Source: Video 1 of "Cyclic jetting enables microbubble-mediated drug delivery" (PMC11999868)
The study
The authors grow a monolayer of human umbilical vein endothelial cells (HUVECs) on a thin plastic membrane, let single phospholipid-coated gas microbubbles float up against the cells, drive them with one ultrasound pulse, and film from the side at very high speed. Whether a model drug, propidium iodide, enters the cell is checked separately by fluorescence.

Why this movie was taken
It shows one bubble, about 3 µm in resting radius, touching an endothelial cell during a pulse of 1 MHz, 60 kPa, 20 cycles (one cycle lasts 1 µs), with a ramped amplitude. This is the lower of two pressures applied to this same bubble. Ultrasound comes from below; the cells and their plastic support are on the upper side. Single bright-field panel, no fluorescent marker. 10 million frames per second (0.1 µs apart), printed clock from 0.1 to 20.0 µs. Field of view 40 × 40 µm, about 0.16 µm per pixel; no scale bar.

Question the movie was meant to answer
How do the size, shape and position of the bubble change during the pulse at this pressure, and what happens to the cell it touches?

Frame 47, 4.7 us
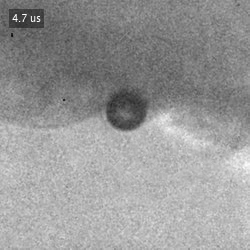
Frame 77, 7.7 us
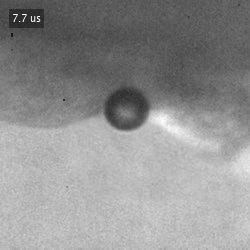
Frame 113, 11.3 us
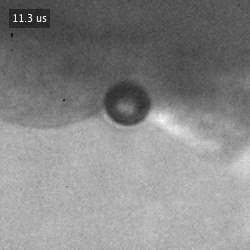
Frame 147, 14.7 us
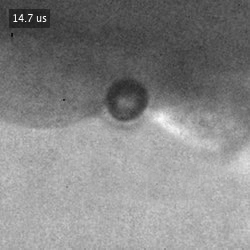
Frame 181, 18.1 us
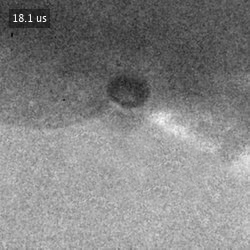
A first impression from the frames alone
A three-lobed collapse shape repeats every cycle without flipping. Seen: near minimum size the bubble is broad toward the cell and tapered toward the fluid. It has the same orientation in even and odd cycles (8.0, 9.1, 10.9, 12.0, 13.1, 16.0 µs) and is nearly round when swollen. Known: parametric surface modes of free bubbles respond at half the drive frequency and alternate between cycles. Inference: the cell or support, or the directional collapse, probably forces a shape locked to 1 MHz. The cell could then receive the same local load every cycle rather than every second one. A weaker alternating component may be hidden under it.

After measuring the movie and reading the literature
Bubble collapses into the same shape every cycle
In one movie at the lower ultrasound pressure, a microbubble touching a cell shrinks into the same three-cornered shape, broad against the cell and pointed toward the fluid, in 12 of 12 consecutive cycles instead of flipping between cycles.

What cannot be tested comes first: no movie shows this bubble on bare plastic or away from a boundary, so the cause is inferred, and the load on the cell was not measured.

Surface ripples on a sound-driven bubble usually grow as an instability that reverses each cycle. This bubble does not reverse. In 12 of 12 collapses from about 5 to 16 us (24 of 24 frames), it is three-cornered, broad against the cell, with its free vertex at 90-108 degrees; it is nearly round when swollen. Shape power sits at 1 MHz and its harmonics, with the half-frequency family below background for two-fold and three-fold modes and for the centroid, where the paper's expected l=1 mode would appear. Collapse images correlate at 0.982 with the next cycle and 0.970 with the one after. The tests do find alternation elsewhere: the l=3 gel bubble gives 0.35 and 0.91, and a 150 kPa bubble on a cell has vertical half-frequency power of 7.66 against 1.13.

Limits: this is one bubble. Orientation is lost in cycles 17-19 (1 of 6 frames). Alternating hints of 2-2.5 standard errors remain among twelve tests, so a component of 1-2% of the radius is possible.

The likeliest account is a directional forced collapse near, but below, instability onset: expansion is 0.8-1.0 um, and first jets appear at about 1 um. The same bubble at 160 kPa shows the same orientation in its first two deforming cycles, then loses it. There, centroid half-frequency power rises, but three-fold power and image correlation show no alternation, so a switch to the half-frequency mode is not established. Two other cell-attached bubbles show no three-fold shape, which makes a local cause, such as attachment at the notched left corner, a serious rival to the support.

The paper says compressions become non-spherical with jets aimed at the cell, prints three same-way collapses under 'No jetting', and notes that gradients can favour one jet direction. It was not seen to analyse odd and even cycles here. Asymmetric collapse at boundaries is long known, and a simulation gives related one-cycle shapes beside a soft cell. What is left is a careful measurement: a new case of a known kind.

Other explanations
1. Half-frequency (Faraday) mode as main cause, missed by sampling: 3%. Ten frames per cycle resolve it and controls show it. A small component of about 0.01-0.02 of R remains possible.
2. Local cell attachment or coat irregularity: 30%. FOR: lower-left notch where the visible cell edge meets the bubble; three-fold shape absent in the two other cell bubbles measured; same bubble and spot show it at 160 kPa. AGAINST: axis close to the support normal. Untested.
3. Sound direction alone: 20%. FOR: same axis as the support normal; the paper finds about 80% of modes align with sound. AGAINST: smaller calculated impulse. Untested.
4. Segmentation or refraction artefact: below 5%. Swollen bubbles in the same background are round, and the shape is plain in raw frames and averages.

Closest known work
Nearest opened: PMC11999868 (source). Same movie; asymmetric cell-directed compression and per-cycle one-way jets at 160 kPa are stated or pictured. Left as new: the measurement that the 60 kPa deformation is period-1 with no detectable half-frequency part.
PMC13196540 (opened, passages): simulated bubble beside a soft cell, asymmetric inverted-cone collapse; first cycle only, and cone end near the cell, opposite to here.
PMC5501608 and PMC10565720 (opened, passages): side-view non-spherical shapes mentioned; no period analysis. The latter cites Vos et al. 2008 on non-spherical vibrations of microbubbles against a wall, which I did not read and which may already cover forced wall shapes.
PMC13090523, PMC13594964, PMC13028647: abstracts only.
Established knowledge: boundaries force asymmetric collapse at the driving period.

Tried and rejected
Polar tracking of the l=3 control failed on its bright centre; replaced by thresholding and a segmentation-free correlation. 160 kPa track invalid after about frame 111; the longer window was dropped. Late horizontal half-frequency signal rejected (frame 170). Apparent late alternation of flattening rejected (0.022 +/- 0.033; 0.009 +/- 0.015). The claim that raising pressure clearly adds alternation to this bubble was withdrawn: shape and image tests do not support it. 150 kPa movie first cropped wrongly, then seen and measured.

